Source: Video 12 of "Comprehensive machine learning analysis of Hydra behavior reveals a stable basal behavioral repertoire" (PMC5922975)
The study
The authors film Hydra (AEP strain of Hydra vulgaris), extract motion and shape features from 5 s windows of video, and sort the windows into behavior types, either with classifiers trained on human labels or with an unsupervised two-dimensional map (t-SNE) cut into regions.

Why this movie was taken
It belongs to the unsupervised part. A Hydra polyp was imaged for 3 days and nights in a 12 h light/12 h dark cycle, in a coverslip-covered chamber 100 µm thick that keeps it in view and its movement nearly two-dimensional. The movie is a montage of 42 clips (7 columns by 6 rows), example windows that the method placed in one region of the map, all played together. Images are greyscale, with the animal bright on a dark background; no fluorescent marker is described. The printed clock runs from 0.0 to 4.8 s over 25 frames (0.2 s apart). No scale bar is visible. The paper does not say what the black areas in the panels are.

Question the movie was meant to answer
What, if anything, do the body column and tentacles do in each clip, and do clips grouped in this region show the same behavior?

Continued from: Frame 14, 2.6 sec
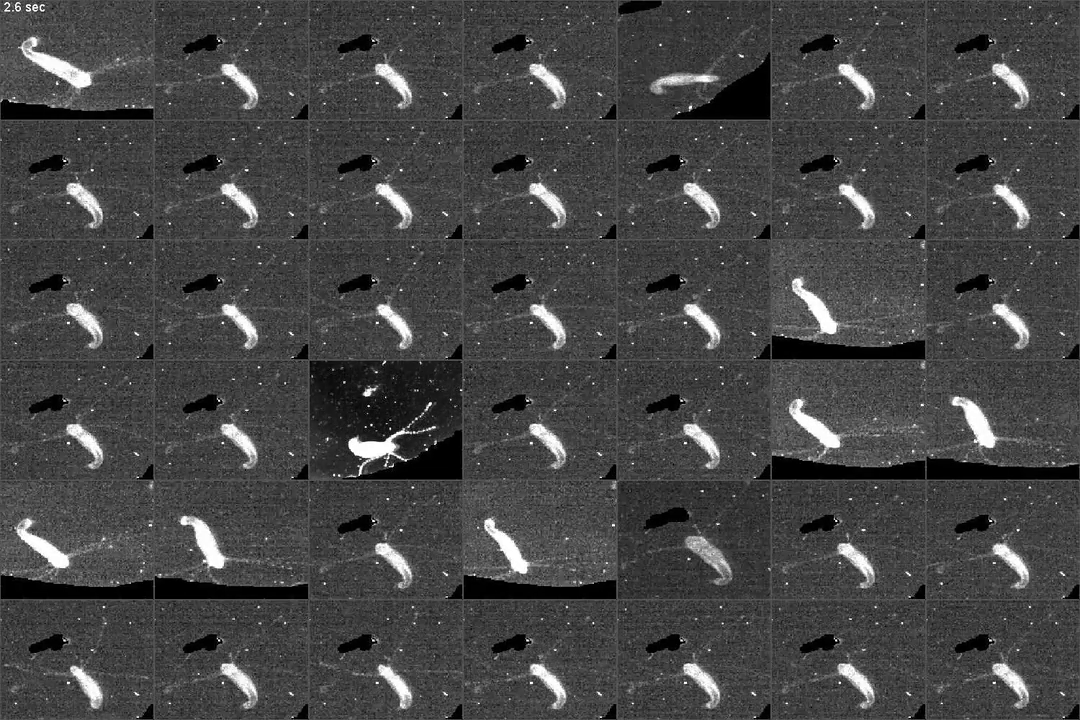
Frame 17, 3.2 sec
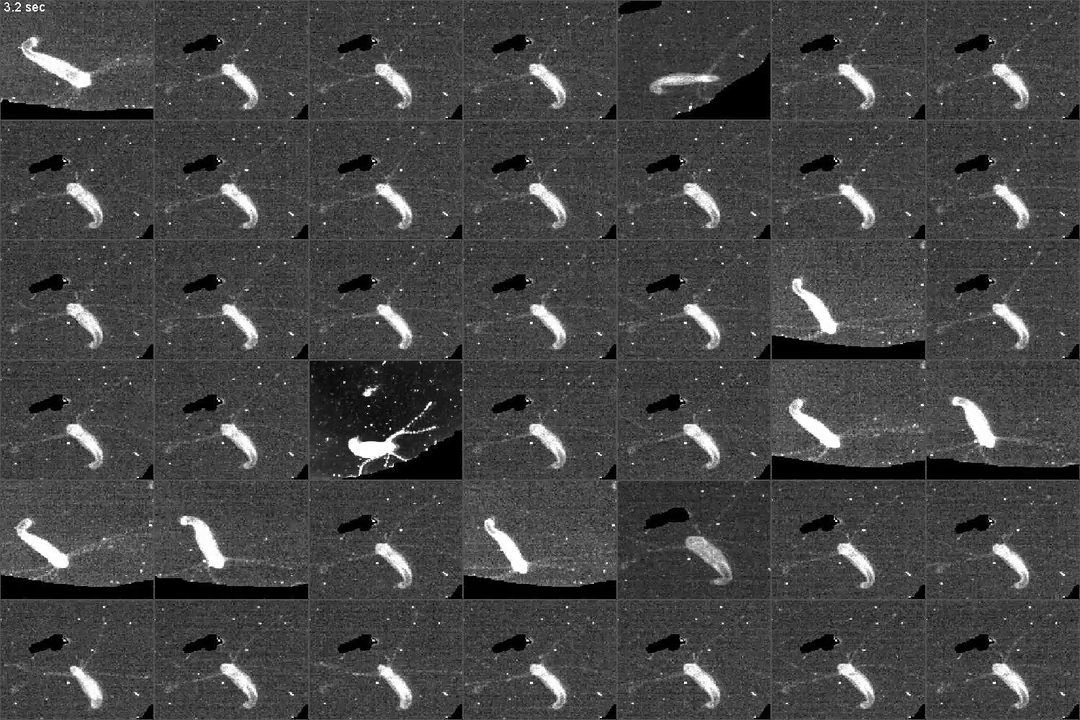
Between 2.6 and 3.2 s the columns remain nearly motionless, almost two-thirds through the window, but some tentacles do not. The stouter animal's forward pair swings to about 3% of a body length from its start. In the dim, larger-looking clip, two tentacles also change course slightly and the head end draws back by only 1-2% of the column's length, with the foot fixed. This is far too little to call a contraction.

The clips weaken the idea that these windows catch pauses inside a contraction burst. Pulses in a burst are generally seconds apart, so if many of these 42 windows came from bursts, at least one would probably have shown a step by now, and the column would usually be partly shortened. They fit the longer quiet between bursts; in confined Hydra, spontaneous contraction events came on average about 73 s apart [PMC8324302].

The clips are not 42 independent tests, however. About three-quarters share nearly the same pose and place, so they probably sample one anchored stay, with the seven oppositely oriented clips perhaps sampling another. The evidence for a quiescent body therefore rests on a few distinct postures.

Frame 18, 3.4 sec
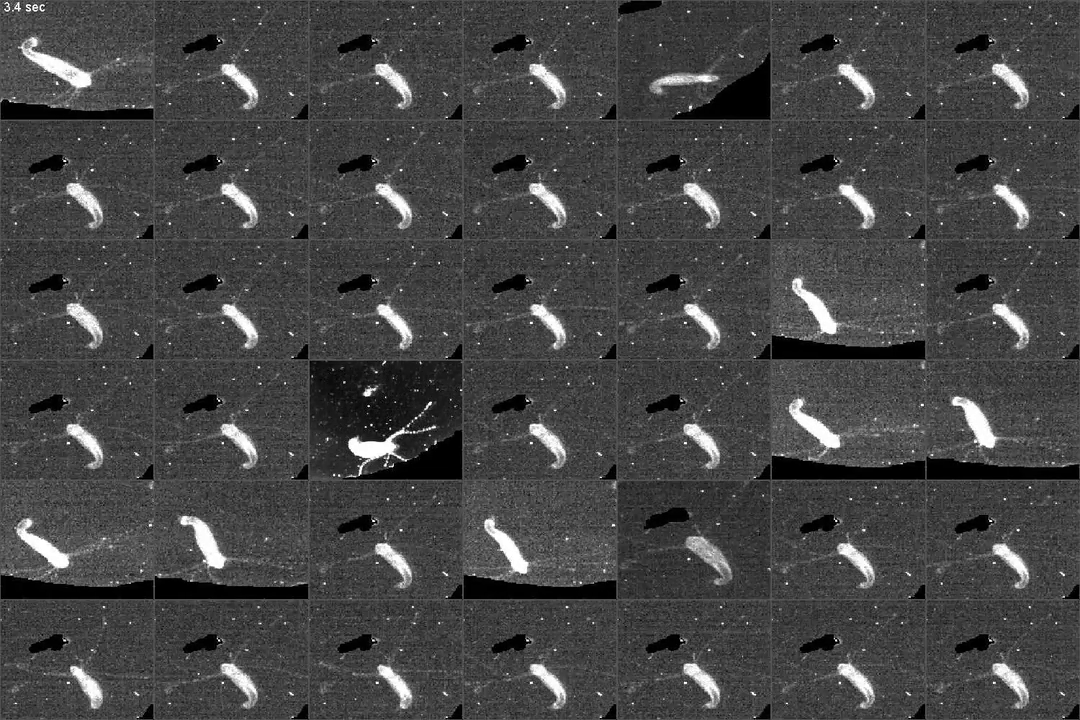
The columns stay quiescent from 3.2 to 3.4 s: none shortens, lengthens or bends, and the stalk hooks hold. The stouter animal's forward tentacles keep swinging, now 3-4% of a body length from their start, while its rear-pointing one stays where it stopped.

Small fixed specks beside the animals give a stricter check, because they serve as landmarks in the chamber. In the matching clips, the head keeps the same distance from the specks near it, and the hooked foot keeps its distance from the one beyond it, so the polyp is neither creeping nor slowly stretching by a detectable amount. The specks sit in the same places from clip to clip, which also supports reading these windows as one anchored stay. In the stouter animal's clip the specks are just as fixed, so its moving tentacles are not an effect of image drift.

Elongation slow enough to move the head by less than the image can resolve over these seconds would still be missed, and a window this short cannot exclude it.

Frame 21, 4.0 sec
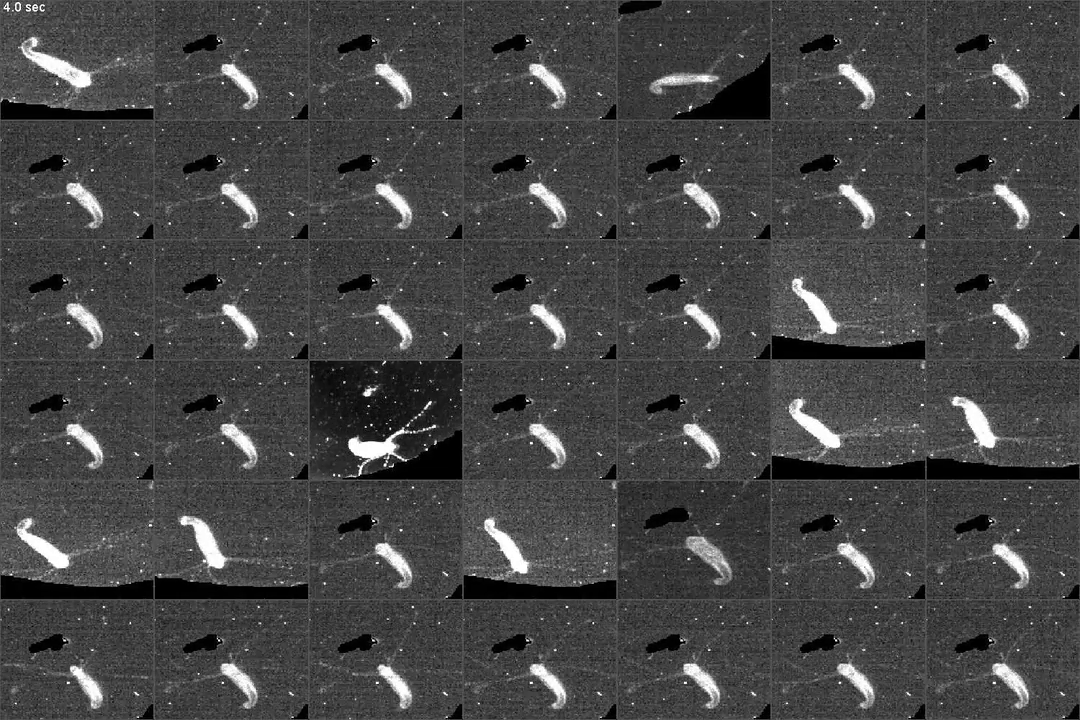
The columns remain quiescent to 4.0 s, while the stouter animal's forward tentacles have swung about 4-5% of a body length as a pair. They move together from a shared base region beside the head, so the bend is probably near the tentacle bases. In one matching clip, the tip of a faint tentacle also bends slowly to one side, by a few percent of a body length.

The stouter animal is informative because its short column might have meant that a contraction had just ended. In Hydra generally, the body re-extends over many seconds after a burst, yet here the column does not visibly change length. It is probably resting at a shorter set length, although re-extension too slow to see remains possible and the strong brightness of that clip may exaggerate its girth. Its tentacles are long and move while the short body holds still, which suggests that tentacle and column muscle are controlled separately.

In work on a sleep-like state in Hydra, animals counted as asleep after at least 20 min without moving [PMC11773864]. These seconds cannot distinguish it from ordinary wakeful rest.

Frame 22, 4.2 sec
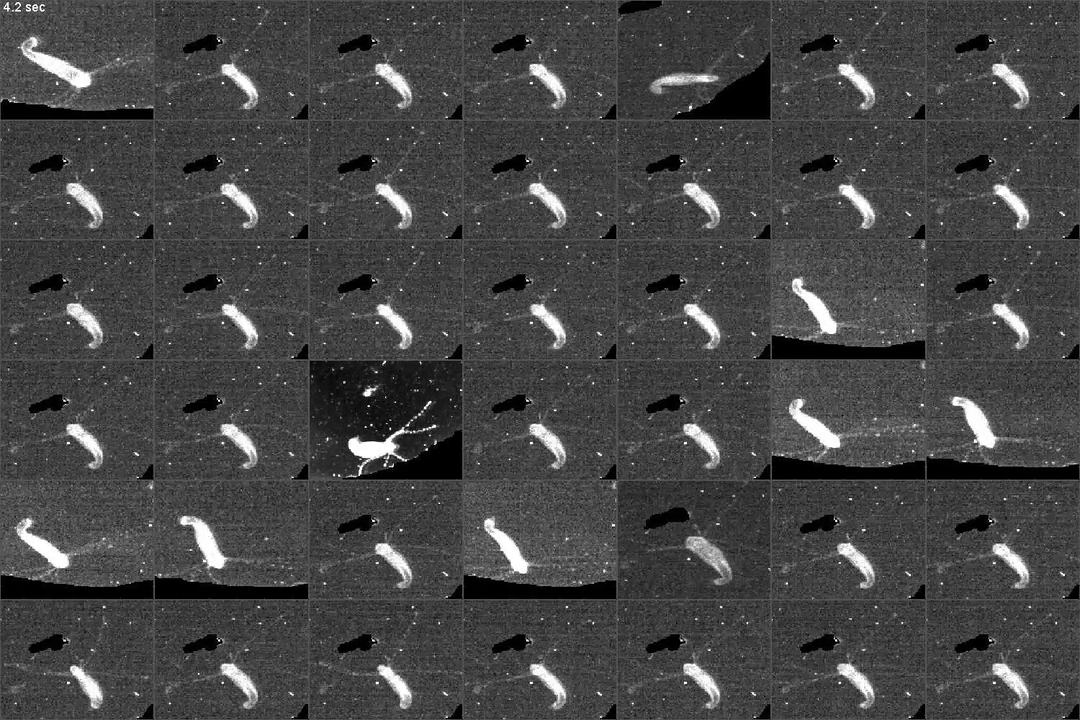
The columns remain quiescent from 4.0 to 4.2 s: none shortens, lengthens or bends, and the stalk hooks hold. The stouter animal's forward tentacles are still swinging, now about 5% of a body length from their start.

One oppositely oriented clip gives a finer check on the thin tentacles. A long tentacle there (perhaps two lying close together) carries a row of bright dots, probably stinging-cell batteries like those of the stouter animal. The row keeps its course and rough spacing. Because contraction of a tentacle draws its batteries closer together, this argues against local shortening, although dots this faint would hide small changes. In a second clip of this group, a similar pair of beaded tentacles has drifted sideways by 1-2% of a body length since the start, again over a still column.

With less than a second left, a slow contraction or elongation that built up over the window should have become visible by now, so a resting body with occasional slow tentacle movement is the best reading.

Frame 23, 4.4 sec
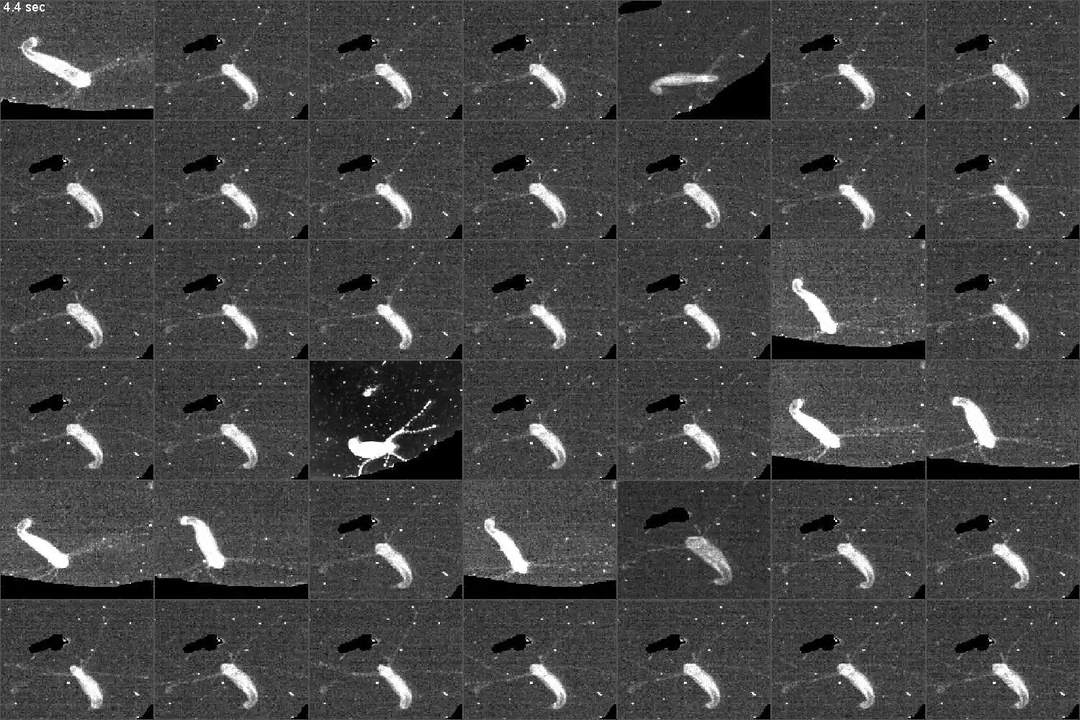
The columns remain quiescent from 4.2 to 4.4 s, and the loops and crooks of the stalk hold in the oppositely oriented clips, while the stouter animal's forward tentacles swing on to about 6% of a body length. The tentacle tip that was bending in one matching clip also continues slowly. In another matching clip, a tentacle looks broken partway along, but its base and the faint patch farther out have not moved, so this is a loss of faint signal and not a retraction.

Earlier notes credited the held body postures mainly to balanced muscle tone, but passive support may contribute as much. In Hydra, an elastic extracellular matrix, the mesoglea, lies between the two epithelial layers and resists deformation, while the fluid-filled gut stiffens the tube. The thin chamber may also help hold a bent stalk in place. A resting polyp could therefore keep its curve for seconds with little muscle activity. The frames show that the column's posture is stable, but cannot separate active tone from passive support.

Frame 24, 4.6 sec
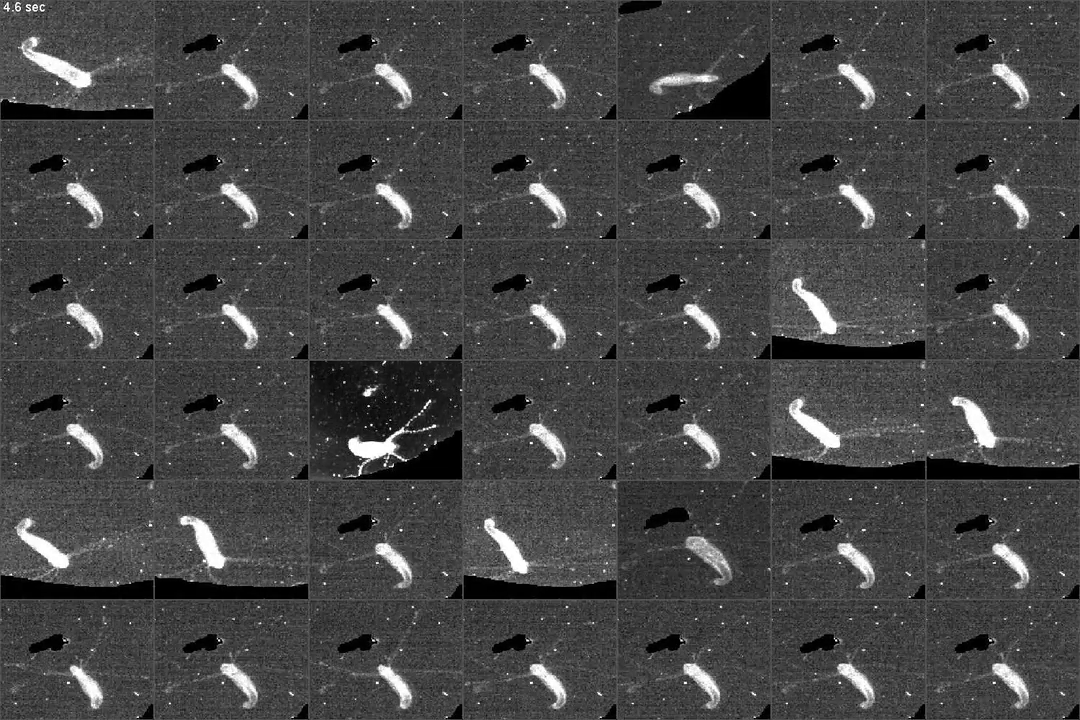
The columns remain quiescent from 4.4 to 4.6 s: none shortens, lengthens or bends, and the stalk loops and foot hooks hold. The stouter animal's forward tentacles continue their swing, 6-7% of a body length from their start, faster than when it began. The bright dots along the long tentacle in one oppositely oriented clip still follow the same course, so there is no sign of late tentacle contraction there.

The dim polyp that looks longer and broader than its matching neighbours also has a larger dark patch beside its head, in keeping with the wider spacing of its specks. Both point to a larger image scale rather than a more extended animal, although what the patch represents is unknown.

With almost the whole window observed, any pause between contraction pulses would have to span nearly all of it in every clip. Sustained rest of the body is the simpler reading, with occasional long pauses or very slow elongation not excluded.

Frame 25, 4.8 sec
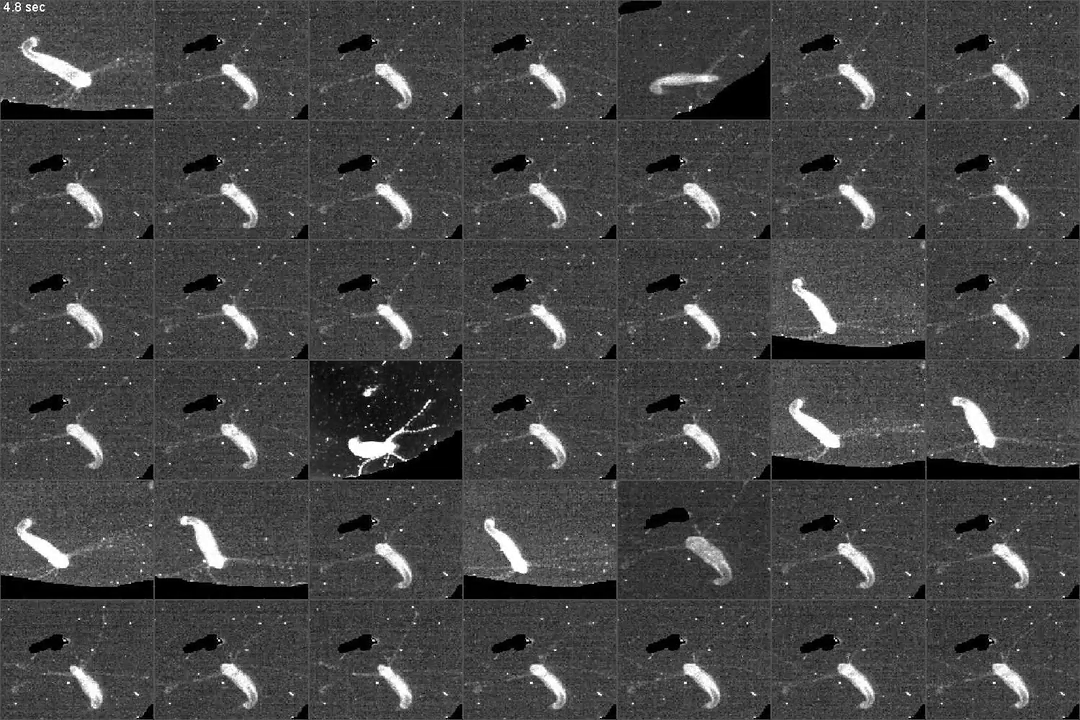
The columns end the window as they began it, at rest: from 4.6 to 4.8 s none shortens, lengthens or bends, and the stalk hooks and loops hold. The stouter animal's forward tentacles are still moving, about 7% of a body length from their start, and its rear-pointing tentacle has stayed near the column since it stopped.

Over the whole movie, then, neither longitudinal nor circular muscle visibly shortens or lengthens a column in any clip. The grouped windows share a quiescent body despite differences in stalk bend and orientation, but not completely still tentacles: about eight of the 42 clips show some slow tentacle movement, plain only in the stouter animal and a few percent to a tenth of a body length elsewhere. Tentacle muscle probably bends a few tentacles locally, though water movement is not excluded. Low muscle tone, with passive support from mesoglea and gut fluid, probably maintains the body postures, and the nerve net may still fire without moving the body.

Two limits remain. Most clips probably sample one anchored stay, so pose may have contributed to the grouping alongside stillness. These are also chosen examples, so they cannot show whether the same map region contains polyps that move more, or how long each quiet spell lasted.

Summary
Hydra is a fluid-filled tube of two muscular epithelial layers. Known from other work: ectodermal fibres shorten the column, endodermal fibres narrow and lengthen it, and nerve-net circuits drive both. At 0.0 s most polyps hold a moderately extended, curved column, with a hooked end (probably the foot) and long, thin tentacles trailing from the head. From 0.0 to 4.8 s no column visibly shortens, lengthens or bends. Heads and feet keep their distances from fixed specks, except that in one dim clip the head end draws back by 1-2% of the column. At 1.0, 2.4 and 4.0 s the body poses still match the start.

Some tentacles do move. In the stouter animal, a rear-pointing tentacle swings about 5% of a body length toward the column, mostly between 0.6 and 2.4 s, and then stops; two forward ones begin near 1.8 s and swing about 7%, faster toward the end. About seven other clips show slight tentacle shifts.

Postures differ between clips: 32 share nearly one pose and place, seven lie in another orientation, one is a stouter animal with beaded tentacles, one is slender and dim, and one is the common pose at a larger image scale. Low muscle tone, elastic mesoglea and gut fluid probably hold these shapes. Nerve and muscle activity were not imaged, so firing without movement remains possible.

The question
In every clip the body column does nothing beyond that 1-2% shift, and in most the tentacles stay extended without detectable movement. In about eight of 42 some tentacles move slowly, plainly in only one. The clips therefore share one behavior, a quiescent body, but the group tolerates mild tentacle swaying. In the study's own contraction examples, by contrast, columns lose about a fifth of their length in the same time, and in its tentacle-swaying examples every clip shows movement.

The movie answers clearly for the columns in these clips, but partly for the tentacles, whose faint tips cannot all be followed, and for the region as a whole. Most clips probably come from one anchored stay, so shared pose may have helped group them, and chosen examples cannot show how many windows were misplaced.

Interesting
1. The 32 matching clips nearly repeat one pose, including most tentacle courses. They may sample one long quiet spell, perhaps the sleep-like state described elsewhere, where animals counted as asleep after at least 20 min without moving [PMC11773864]. One stay is likely; sleep is a guess. Test: recover window times and light phase, measure bout length, and compare responses to a light or touch stimulus with those of active polyps.

2. In the oppositely oriented clips, the hooked end stays in nearly the same place while stalk bend and column angle differ, the angle by about 30 degrees. An anchored polyp may reset its posture between windows, then hold it passively. Moderately sure of the differences, less of the mechanism. Apparent length differences are partly image scale. Test: track the intervening video and image calcium in both muscle layers.

3. The stouter animal's tentacles swing one side after the other while its column and foot stay fixed, so tentacle muscle may be driven apart from column muscle. The movement is certain; its cause is not, because water flow could push a tentacle. Muscle calcium pulses confined to the tentacle region are known in Hydra between contraction bursts [PMC8324302]. Test: image calcium in tentacle and column muscle together, with drifting tracer particles to measure flow.

